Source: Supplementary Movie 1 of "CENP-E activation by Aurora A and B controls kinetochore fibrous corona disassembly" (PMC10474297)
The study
The authors combine mutants, RNAi, inhibitors and live imaging in human cells to ask how phosphorylation of CENP-E, a kinesin motor that moves towards microtubule plus ends, affects the fibrous corona, the outermost layer of the kinetochore.

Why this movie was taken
To compare normal CENP-E with a mutant during mitosis. Stable U2OS cells make doxycycline-induced GFP-CENP-E, with endogenous CENP-E depleted by siRNA. Top row: wild type (WT). Bottom row: T422A, in which the threonine phosphorylated by Aurora A and B kinases is replaced by alanine. Left: GFP-CENP-E alone (grey). Right: merge of GFP-CENP-E (green), DNA (H2B-RFP, shown blue) and microtubules (SiR-tubulin, red). Spinning-disk confocal, maximum projections of z-planes 1 µm apart. The clock is hour:min, 00:00 to 01:24 over 29 frames, which works out at about 3 min per frame. No scale bar is visible in the frames seen.

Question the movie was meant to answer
Where is CENP-E over time in WT and T422A cells, and how do the chromosomes and spindle behave in each?

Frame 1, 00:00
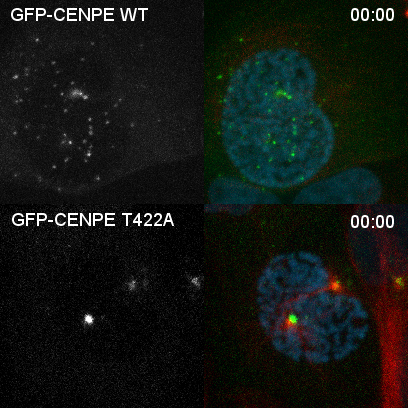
CENP-E is a kinesin that walks toward microtubule plus ends. In mitosis it joins the fibrous corona of kinetochores and helps carry chromosomes lying near a spindle pole toward the equator, while dynein pulls toward the pole, where the minus ends are gathered. Aurora kinases phosphorylate T422, close to the motor domain. With endogenous CENP-E depleted, the experiment asks whether the unphosphorylatable T422A motor still reaches and stays on kinetochores, and whether chromosomes still align.

Both cells are still before nuclear envelope breakdown, judging by their compact, smoothly outlined nuclei. The WT cell looks like late G2 or early prophase: its chromatin is only finely textured, and CENP-E forms many small puncta plus one brighter cluster. Some puncta lie beyond the nucleus, so at least those are cytoplasmic; in a projection, those overlying the DNA may sit above or below it rather than at kinetochores.

The T422A cell is further into prophase, with chromatin condensed into threads and two separated microtubule asters marking its centrosomes. The mutant is concentrated at these asters, very unequally, with few puncta elsewhere. That is unexpected for a plus-end motor, and could reflect minus-end transport, centrosomal retention or aggregation. The difference in stage limits direct comparison for now.

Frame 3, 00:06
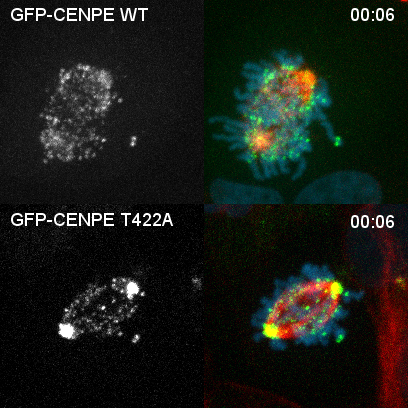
Both cells have entered prometaphase, and T422A clearly can load onto kinetochores, so T422 phosphorylation is not strictly needed for initial recruitment. By 00:03 the mutant already had a small bipolar spindle and many CENP-E puncta, so its nuclear envelope had broken down. The WT envelope was probably just becoming leaky then: its nucleus kept its outline but hardly excluded CENP-E any longer, and a faint CENP-E haze lay on both asters. Only by 00:06 has WT splayed its chromosomes and filled the region with puncta, probably kinetochores. Kinetochores face inward while arms point outward, as expected when microtubules capture kinetochores and arms are pushed or left outside.

WT CENP-E is spread over the kinetochores, with only a haze at the poles. T422A instead builds up intensely at both poles as its spindle elongates by about half between 00:03 and 00:06. Its kinetochore puncta have not yet weakened overall, so the polar pool cannot simply mirror emptying of coronas; dynein may carry off mutant while fresh mutant loads, or poles may recruit it directly, since it was at the asters before breakdown. An outlying chromosome in each cell keeps a bright CENP-E pair, fitting coronas with few microtubule contacts. The mutant is up to 3 min ahead.

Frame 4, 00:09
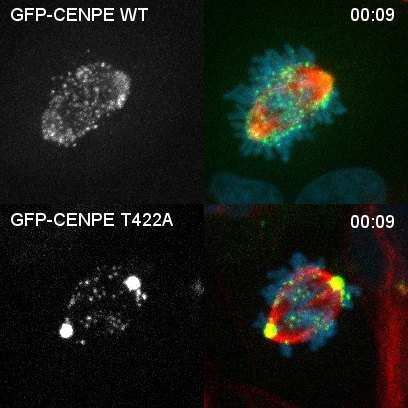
The WT cell has organised its microtubules into a clear bipolar spindle over these 3 min, with kinetochores along its surface and chromosome arms radiating outward. Its outlying chromosome is no longer separate, and a bright CENP-E cluster now sits beside the nearer pole. Dynein probably hauled the chromosome in along astral microtubules, the usual first step before CENP-E helps it toward the equator, but the 3 min gap hides its path. WT CENP-E still marks many kinetochores, with a broad, moderate haze around both poles.

T422A has become more polarised: both poles stay intensely bright while CENP-E away from them has dropped by about a quarter, leaving sparser and mostly dimmer puncta. This is the first clear loss from kinetochores and fits stripping toward minus ends, although no particles can be followed in transit. Its outlying pair has also left its former position, and the brightest remaining puncta lie on chromosomes beside one pole, probably on kinetochores with few stable attachments. Many others already lie in the spindle's middle region, so much early congression proceeds despite the mutation.

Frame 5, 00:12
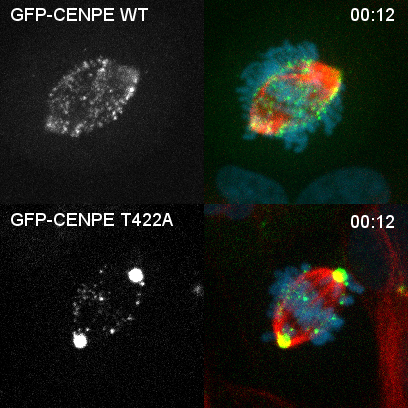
Both cells are now congressing chromosomes, but on very different CENP-E distributions. In WT, arms that projected around and beyond the poles at 00:09 have drawn in and the chromatin lies more along the spindle's flanks, while the poles have sharpened as microtubules focus. The CENP-E cluster beside one pole is still there, with further puncta strung along the adjacent spindle edge toward the middle. Some kinetochores may be on their way to the equator while others are held back at the pole, though individual ones cannot be tracked across 3 min. Many WT kinetochores stay labelled and the polar haze remains weak.

T422A's chromatin is also gathering centrally, and its kinetochore puncta are fewer, with their summed signal down by about another fifth, supporting continued loss from coronas. The poles are saturated, so further accumulation there cannot be judged. Chromatin still sits beside both poles, with CENP-E puncta most evident near one, so those chromosomes may be the real test of the mutant motor. The spindle has also rotated by about 15°, probably through cortical pulling on astral microtubules.

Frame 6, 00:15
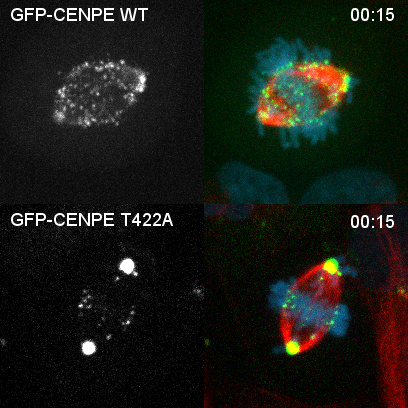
The T422A cell has formed a recognisable metaphase plate within these 3 min: most chromatin now makes a band across a narrower spindle, so most of its chromosomes can congress with the mutant motor. Mutant puncta have halved in number, nearly vanishing from the plate's centre and persisting mainly at its edges, consistent with coronas being emptied as kinetochores gain end-on attachments. In other human cells, centrally placed chromosomes align without CENP-E, so this plate does not prove the mutant works. A few chromosomes remain beside or behind both poles, with small puncta near one, which is the pattern expected when CENP-E-driven transport fails; delay is still possible.

WT remains in prometaphase despite only a slight lag, with arms radiating and many kinetochores labelled. The CENP-E cluster beside one pole has become much larger and brighter, next to protruding chromatin. WT kinetochores are therefore probably gathering at that pole, as dynein would do, and enlarging their coronas while they lack end-on attachments.

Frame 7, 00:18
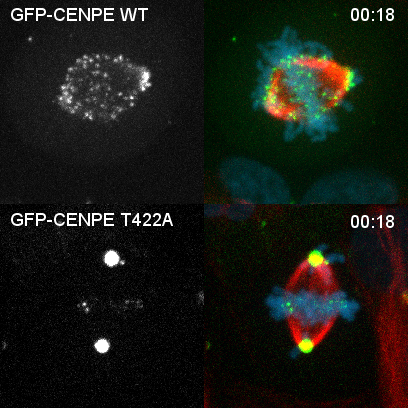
The T422A cell is separating its chromosomes into two populations: a plate that keeps tightening and a few chromosomes stranded at the poles. The plate now lies square across the spindle, which has turned further. Mutant puncta that sat between pole and plate at 00:15 are gone, so those kinetochores either joined the plate or lost their CENP-E. The remaining plate puncta are fewer and mostly dim, in line with continuing loss as attachments mature. Chromatin still lies beside and behind both poles, with one punctum persisting next to a pole, so some mutant motor is probably on a kinetochore there. It has not yet moved equatorward, which could be failed transport or simply delay.

The WT cell is starting to gather chromatin into a loose band across its spindle, with many kinetochores still labelled. CENP-E is brightest in the cluster beside one pole, with a little chromatin, and a looser group of puncta with arms projecting beyond it has built up around the other. WT therefore has polar chromosomes to clear at both ends, and the comparison now rests on whether it does so.

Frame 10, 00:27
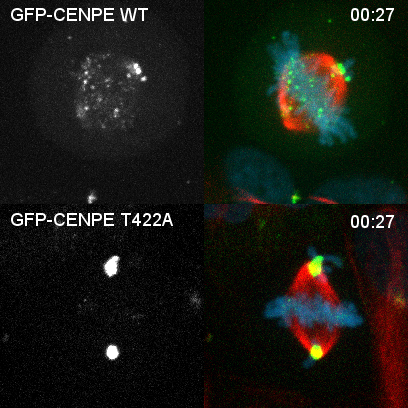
The T422A cell has apparently brought one polar chromosome to its plate. By 00:21 a labelled pair, with chromatin trailing outward, had left the pole along the spindle's edge; by 00:24 a bright punctum and protruding chromatin sat at the plate on that side, probably the same chromosome. CENP-E-driven gliding could explain this, but so could end-on attachment without help from the mutant: in other U2OS cells, T422A chromosomes start congressing about as inefficiently as in CENP-E-depleted cells (PMC12540835). By 00:27 that punctum had gone and the plate was almost unlabelled, fitting corona loss soon after alignment. Chromosomes still remain at both poles, so rescue is incomplete.

The WT cell has largely cleared one of its two poles. CENP-E puncta were crowded there, with arms projecting beyond, until 00:24; by 00:27 the bright ones are gone and nearly all that chromatin has joined a plate across a shorter, rounder spindle. At the other pole CENP-E stays intense in a few puncta beside chromatin. Aligned kinetochores in WT lose CENP-E too, but more slowly and without the mutant's massive accumulation at both poles.

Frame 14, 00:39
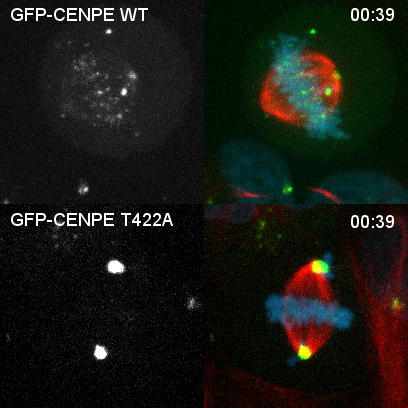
The WT cell is now clearing its last visible polar chromosomes, while T422A is not. WT held its intense CENP-E cluster and attached chromatin at one pole until 00:33. By 00:36 the cluster had broken up, one punctum with its own chromatin sitting farther along the pole's edge, and by 00:39 the protruding chromatin was gone, leaving one bright punctum between pole and plate and a weaker signal at the pole. This abrupt departure after a long wait fits a kinetochore escaping dynein by CENP-E-driven gliding. It also fits a newer model in which CENP-E mainly helps stabilise end-on attachments that then start the movement (PMC12540835); a 3 min interval cannot separate them. Puncta on the WT plate have dimmed but remain visible.

In T422A, the plate stays compact and virtually unlabelled, with nearly all the mutant motor at the poles. The cap at one pole is uneven, its lobes lying against polar chromatin, so part of it may be on kinetochores there. Chromosome arms swing around that pole, but chromatin remains at both. After this much longer wait, failed transport is more likely than brief delay. Neither cell has entered anaphase; in T422A, unattached polar kinetochores are probably keeping the spindle checkpoint active.

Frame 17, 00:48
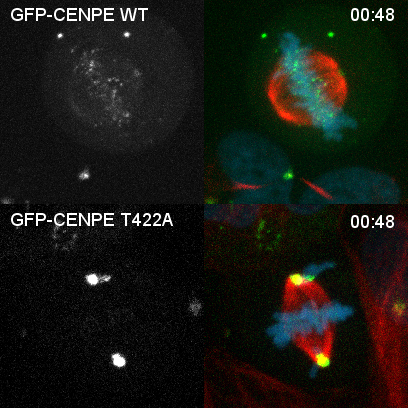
The WT cell has finished congression as far as can be seen. The bright CENP-E punctum between pole and plate became smaller, paired puncta nearer the plate by 00:42, then could no longer be told apart from plate puncta by 00:45, as expected of a last kinetochore pair arriving and losing excess corona. The plate is tighter and still carries modest CENP-E, while the polar signal fades.

T422A shows why its polar chromosomes matter: the lobed cap at one pole sends out extensions by 00:42, and by 00:45 a bright CENP-E spot has separated from it, sitting at the base of a chromosome whose arms trail outward. By 00:48 it has stretched back toward the pole. Part of the mutant at this pole is therefore probably on a polar kinetochore. This kinetochore has motor but makes no sustained progress equatorward, so absence of CENP-E is not the explanation; dynein may be dominating, or the stretched signal may be corona being stripped. Chromatin also persists at the other pole, and neither cell has entered anaphase.

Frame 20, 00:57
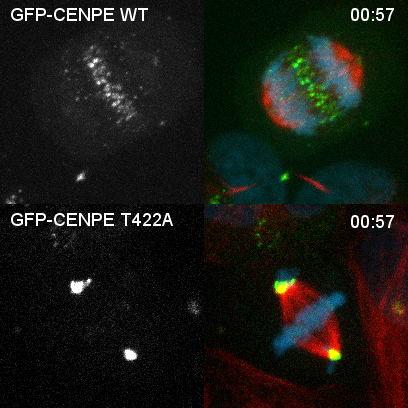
The WT cell has satisfied its spindle checkpoint and entered anaphase between 00:51 and 00:54, within about 10 min of its last visible polar kinetochore joining the plate. By 00:54 sister chromatids form two masses, which move further apart by 00:57. WT CENP-E mostly stays behind, changing from dim plate puncta into a brightening band between the masses, though a few puncta lie elsewhere. This plus-end motor is probably moving to overlapping central spindle microtubules as falling CDK1 activity lets the midzone assemble, as known from other work.

The T422A cell, although it broke down its envelope first, remains arrested with chromatin at both poles. Its plate is now thinner and straighter, and its spindle has turned further. At one pole the mutant keeps a cap with a side projection against the chromatin's inner face, arms pointing away. That persistence argues against rapid, complete stripping and favours kinetochores retaining motor while held poleward, probably by dynein, and sustaining the checkpoint.

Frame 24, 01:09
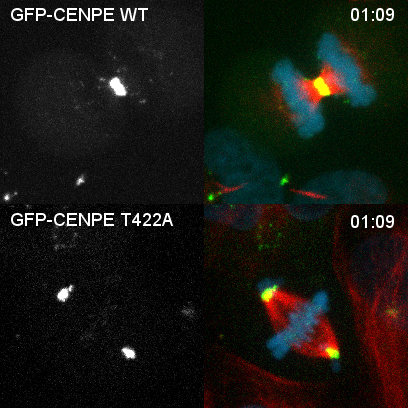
The WT cell has gone from anaphase into cytokinesis, and its CENP-E has become part of the central spindle. At 01:00 CENP-E puncta align across the midzone; by 01:03 they are condensed into a short, intense bar on a bundle of microtubules, as the cytoplasmic haze divides into two lobes. The bar then narrows more slowly to 01:09. The contractile ring is probably squeezing the antiparallel microtubules together into a forming midbody while plus-end-directed CENP-E gathers at their overlap. Polar microtubules fade, and the chromatin masses smooth, suggesting telophase.

T422A still holds chromatin and bright CENP-E at both poles, with no midzone band. Its plate stays compact through 01:03, then grows ragged, with finger-like projections along its face by 01:09. Sisters may be starting to separate, through anaphase or cohesion fatigue during prolonged arrest, or chromosomes may simply be shifting. Pole spacing is little changed and no two masses have formed, so anaphase is not established.

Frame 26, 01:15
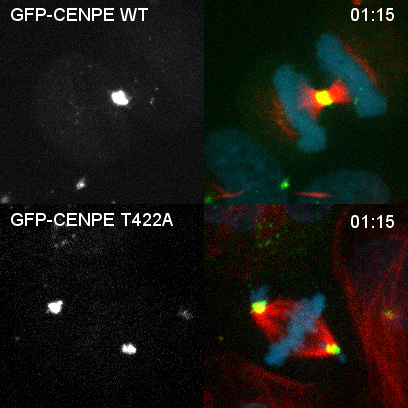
The T422A cell is still holding metaphase, now about 20 min after WT entered anaphase. The fine fingers along its plate at 01:09 have receded, but the plate's edge stays uneven, with different projections at 01:12 and 01:15, and pole spacing does not increase. The fingers were therefore probably chromosomes shifting about the equator rather than sisters separating for good. The spindle turns further and the plate lags slightly, leaving it a little oblique. Mutant CENP-E still caps both poles. At one, the side projection merges into the cap while arms splay outward, fitting kinetochores held close to the pole and keeping the checkpoint active.

The WT cell continues cytokinesis slowly. Its midzone microtubules pinch further and the CENP-E bar shortens into a compact, rounded mass, probably as the ring packs the overlap into a midbody. The chromatin masses become smooth, slightly curved bars, fitting telophase, with microtubules remaining along their poleward faces.

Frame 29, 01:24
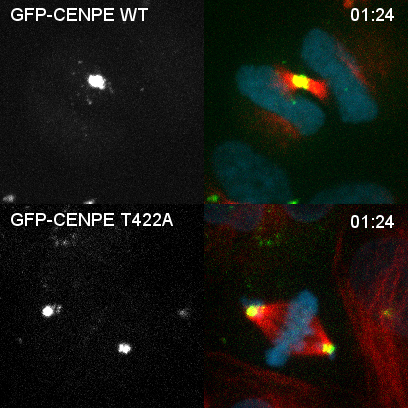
The WT cell is leaving mitosis: its daughter chromatin broadens into smooth, rounded bars, consistent with decondensation and nuclear reassembly, while the midzone narrows further into a forming midbody with CENP-E concentrated at its centre. The daughters have pivoted, bringing one end of their chromatin closer together, probably as they respread. Neighbouring cells show a CENP-E spot in the gap between two microtubule bundles, probably an older midbody. Abscission is not visible.

T422A remains in metaphase at the movie's end, a little over 80 min after envelope breakdown; WT reached anaphase in roughly 50 min. Its plate holds together, with a projection toward one pole, and both poles keep a little chromatin and bright mutant caps. The caps have nevertheless shrunk to less than half their area at 00:27, while CENP-E in neighbouring cells has not faded to match. The polar pool is therefore probably dispersing or turning over, perhaps because few coronas are left to supply it. At one pole the splayed arms have folded back by 01:21, and by 01:24 faint mutant puncta sit on the plate-facing side of the cap. These could mark kinetochores reorienting or beginning to leave, but one frame cannot show sustained transport. Overall, T422A can load onto kinetochores, but this cell fails to clear its polar chromosomes in time.

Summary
Kinetochores far from the equator depend on a contest between dynein, which pulls poleward, and CENP-E, which walks toward plus ends. Both cells probably breached their envelopes by about 00:03 and by 00:06 had loaded CENP-E onto puncta that were probably kinetochores. WT CENP-E stayed spread over many of them and fell gradually as chromosomes aligned. WT kinetochores gathered at both poles around 00:18; one pole cleared by about 00:27–00:30, and the bright cluster at the other held until 00:33, then dispersed, its chromosomes joining the plate by about 00:45. Anaphase began between 00:51 and 00:54. CENP-E then moved to the midzone and condensed into a forming midbody by 01:24.

T422A was already at the asters at 00:00 and saturated both poles by 00:06. Its kinetochore signal then fell, by about three quarters at 00:27. Most chromosomes formed a plate by 00:15, and one more probably joined it by 00:27, but chromatin remained at both poles to 01:24 without anaphase. The polar caps shrank to less than half their area between 00:27 and 01:24. Polar kinetochores are probably keeping the checkpoint active, although no checkpoint protein was imaged.

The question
Partly answered. WT CENP-E goes from kinetochores (00:12), to fading plate puncta with bright polar ones (00:27), to midzone (00:57) and midbody (01:24). T422A reaches kinetochores (00:06) but concentrates at the poles and nearly vanishes from the plate (00:27, 00:57). Both make bipolar spindles and plates; WT clears its polar chromosomes and divides, whereas T422A stays in metaphase with polar chromatin. This movie does not show how the mutant reaches the poles: particles were not followed, and polar signal preceded envelope breakdown. Other movies of the study favour dynein: Supplementary Movie 3 follows a mutant comet toward a pole at 10 s intervals, and in Supplementary Movie 5 Spindly depletion keeps the mutant on kinetochores. Here there is one cell per condition, no kinetochore marker, no depletion-only control, and no matched expression level, so brightness cannot be compared between rows.

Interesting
The mutant sits at asters before envelope breakdown, when it cannot be coming from attached kinetochores. It may have its own route to centrosomes. This is not wholly peculiar to the mutant: WT shows a faint aster haze at 00:03, and in Supplementary Movie 2 a WT cell with Aurora A inhibited has a bright spot near the centre of its microtubules before breakdown. The localisation is clear, the route a guess; image G2 cells with a centrosome marker, with and without dynein inhibition.

The mutant spindle turns by a net 105° or so between 00:12 and 01:24, rocking back by nearly 20° around 00:36, while the WT plate stays within about 15° before anaphase. PLK1 at kinetochores and centrosomes is known to remove force generators from the nearby cortex (PMC5681225), so polar chromosomes might disturb positioning. But a second T422A cell, in Supplementary Movie 5, only rocks within about 35°. The rotation is clear in this cell, its generality and cause uncertain. Measure many cells, image cortical LGN and dynein, and ask whether CENP-E inhibition reproduces it.

Some polar chromosomes stay put beside abundant mutant motor, yet one labelled chromosome probably reached the plate by 00:27. Residual motility is possible, but in other U2OS cells T422A initiates congression much as CENP-E depletion does (PMC12540835), and the Spindly-depleted T422A cell keeps labelled polar kinetochores to the end of its movie. Movement independent of CENP-E therefore seems likelier. I am moderately unsure; track kinetochores every few seconds with an end-on attachment marker, with and without a CENP-E inhibitor.

